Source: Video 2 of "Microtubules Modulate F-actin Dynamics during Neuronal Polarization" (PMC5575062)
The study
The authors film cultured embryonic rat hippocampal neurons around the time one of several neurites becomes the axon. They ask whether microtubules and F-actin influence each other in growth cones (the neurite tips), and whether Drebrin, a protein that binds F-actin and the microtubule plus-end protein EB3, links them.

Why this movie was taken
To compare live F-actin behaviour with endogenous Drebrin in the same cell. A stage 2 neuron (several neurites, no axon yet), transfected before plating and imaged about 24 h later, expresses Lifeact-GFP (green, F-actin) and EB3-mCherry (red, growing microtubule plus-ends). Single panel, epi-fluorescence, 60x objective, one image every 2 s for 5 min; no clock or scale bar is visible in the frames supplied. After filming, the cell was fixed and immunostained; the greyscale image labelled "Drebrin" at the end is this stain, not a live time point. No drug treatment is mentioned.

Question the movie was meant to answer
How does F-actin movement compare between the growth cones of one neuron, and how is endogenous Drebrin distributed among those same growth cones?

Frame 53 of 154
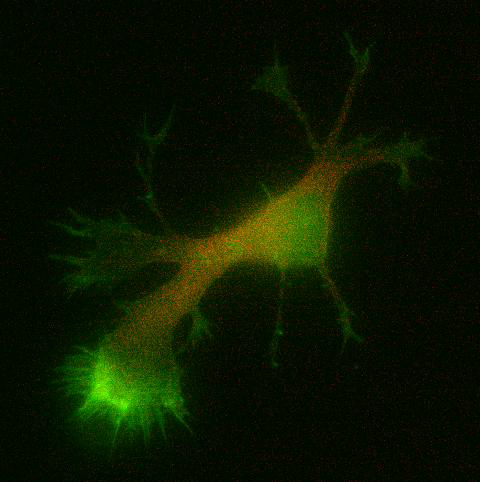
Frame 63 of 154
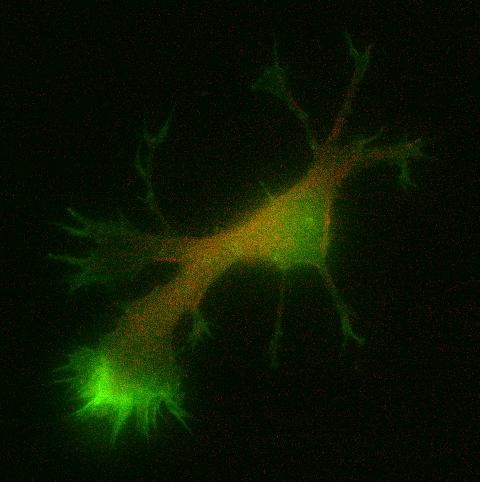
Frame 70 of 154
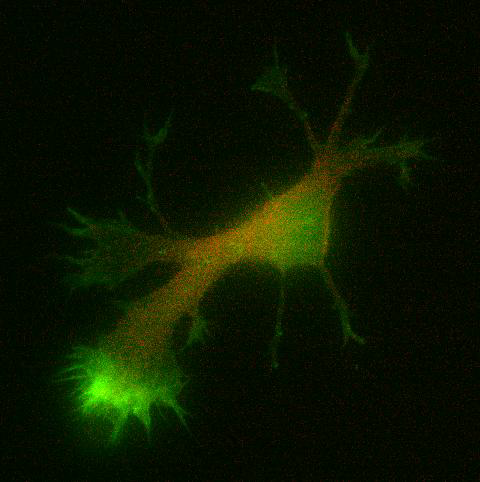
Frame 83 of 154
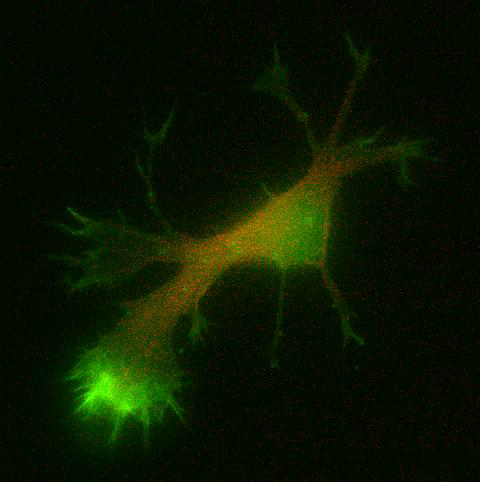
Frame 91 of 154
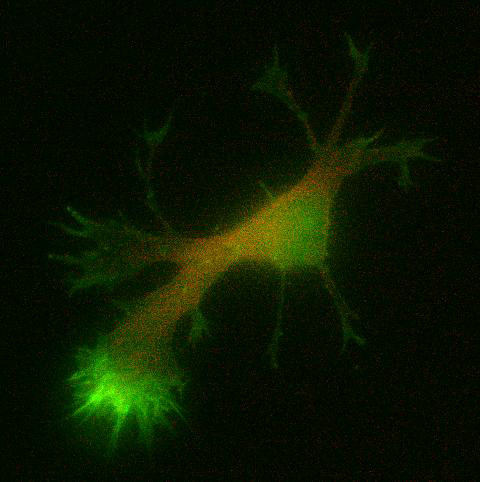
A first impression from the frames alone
Repeated gathering and spreading of F-actin at nearly constant total signal and flow. Seen: F-actin gathers toward the fan-facing half around frames 53 to 78, again near 99, near 131 and near 151. It is more spread or radial near 91, 108 to 123 and 145. Total Lifeact signal and inward flow stay nearly steady by the earlier measurements. Inference: the cone may switch recurrently and irregularly between a focused and a radial network, as an excitable assembly or contractile system could, instead of drifting at random. The return to the same side suggests a standing bias. Four episodes are too few to establish a rhythm, and the shifts are modest.

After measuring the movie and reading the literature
One actin patch, not a recurring switch
In one large growth cone, actin brightened strongly on the fan-facing side once, for about a minute, returned weakly once, and then moved the other way, with no rhythm beyond irregular wandering.

The first reader proposed that F-actin in the large growth cone of this stage 2 neuron gathers four times on the side facing the neighbouring fan, at constant total signal and flow, and suggested an excitable or contractile switch. The tests that would decide the cause (myosin reporter, inhibitors, a clean volume marker, longer film) cannot be run here. The one that can, recurrence against random fluctuation, came out against the claim.

In this single cone, one of the four gatherings is strong. From about frame 55 to 88 a dense Lifeact patch forms on the fan-facing side: that side's share peaks at frame 75 with a prominence of 2.5 SD, and very bright area grows from 273 to about 600-725 px. By eye, filopodia shorten into the patch and bundles re-extend from it. A second gathering near frame 100 is weaker on most measures (0.7 SD), though nearly equal when only the brightest signal is counted. The other two, at 131 and 151, lie below average on the fan side, because actin has moved to the bottom of the cone. Brightness does recover at 151, but elsewhere. Drift, repeated frames and saturation do not explain this.

The total is nearly steady, but rises 4-5% with the main episode, partly in step with the soma, so lamp or focus contributes. Steady flow is unverified: its block-to-block scatter equals its mean.

No return peak exceeds red noise (0.15, p=0.50), and the measures are not bimodal. Power is limited: a rhythm of amplitude 0.03 was always detected, 0.02 usually missed. None of six regions in Videos 1, 5 and 9 recurred either, some of them bleaching or moving.

One result goes against purely independent wandering: sectors of this cone offset one another (variance ratio 0.21-0.27, p<=0.001). It is weak for widely separated sectors and appears in only one of four cones tested. Bundles sliding across sector borders are the simpler reading, untested, than a limited actin pool.

The inferred explanation is ordinary remodelling of a treadmilling cone. The nearest paper opened describes merging and folding filopodia that build local actin accumulations; others give minute-scale lamellipodial cycles and actin turnover. The source paper's Fig. 2 uses this cell for single-line kymographs and the Drebrin comparison; the parts read do not describe redistribution within the cone. What remains new is one quantified example.

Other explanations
Probabilities overlap, because rivals 2 and 3 can contribute alongside the main explanation.
1. Excitable or contractile two-state switching (about 10%). For: a patch lasting about 60 s and a weaker second one. Against: not bimodal, no excess recurrence, and 2 of 4 claimed returns are on the other side. Untested: myosin, Arp2/3.
2. Shared limited actin pool among sectors (about 10% as a contributor). For: variance of the cone total is 0.21-0.27 of summed sector variances, p<=0.001, and 0.17 after soma normalisation. Against: far-left versus far-right gives 1.10, 0.57, 0.73 by detrending (p=0.59, 0.04, 0.055), so bundles sliding across neighbouring borders may explain it; absent in 3 of 4 cones tested: Video 2 fan 0.96 (p=0.49), Video 5 tip 0.57 (p=0.10), Video 9 cone 1.71. Border crossing was not separately tested.
3. Focus, lamp or height change (about 10% as main cause). For: soma co-varies with the cone (r=0.68) and with the fan-side share (r=0.52); epi-fluorescence sums thickness, so a patch folding upward would look brighter. Against: sectors move in opposite directions (corr -0.37 to -0.52); soma and fan sharpness flat.
4. Standing bias to the fan side. The time-mean favours it (107 at 140-170 deg against 64 at 80-110 deg), but it fades during the film, and the Drebrin stain after fixation is highest at 80-140 deg.

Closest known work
Nearest opened: PMC3705140 (excerpts), NG108-15 growth cones with Lifeact. Filopodia merge and fluctuate in number routinely; in fold collapse, bundles from folding filopodia accumulate round the central domain. Same: bundle folding and local accumulation. Differs: there collapse of much of the cone, here local and reversed in about a minute.
PMC4713067 (excerpts): DRG lamellipodia cycle between protrusion and retraction with a period of about 86.5 s and lift off the substrate. Same: minute-scale local change. Differs: edge position, not actin distribution.
PMC3281045 (excerpts): steady-state treadmilling, veil-actin half-life 1-3 min, myosin-II-dependent bundle recycling.
PMC12457675 (excerpts): growth-cone actin pulses with alternating extension and retraction over 10 min.
PMC13538037 (excerpts): soma-initiated actin waves entering one neurite; whole-neurite behaviour. No incoming wave was tested for here.
Not opened: Betz et al. 2009 (stochastic polymerization and steady retrograde flow), seen only as a reference in PMC3705140 and not found in a check.
Left as new: only a quantified single-cone example, plus a sector-compensation statistic that did not repeat.

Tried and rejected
Recurrence by fan-side share, angular centroid, top-10% share, peak and rms against AR(2) nulls: none. Phase randomisation was not used for autocorrelation because it preserves it; it was used for sector compensation. EB3-mCherry as volume control: rejected, because displayed red follows green in the core (r=0.78), consistent with bleed-through or colour mixing. Windowed optical flow: too noisy to say steady or not. Inward drift of the patch: one kymograph line suggested it, but tracked radius stayed at 38-44 px. Frame-wise normalisation as the cause of constant total: whole-frame mean varies 0.9% and the soma rises with the cone, so strict normalisation is unlikely; softer bleach correction is not excluded.

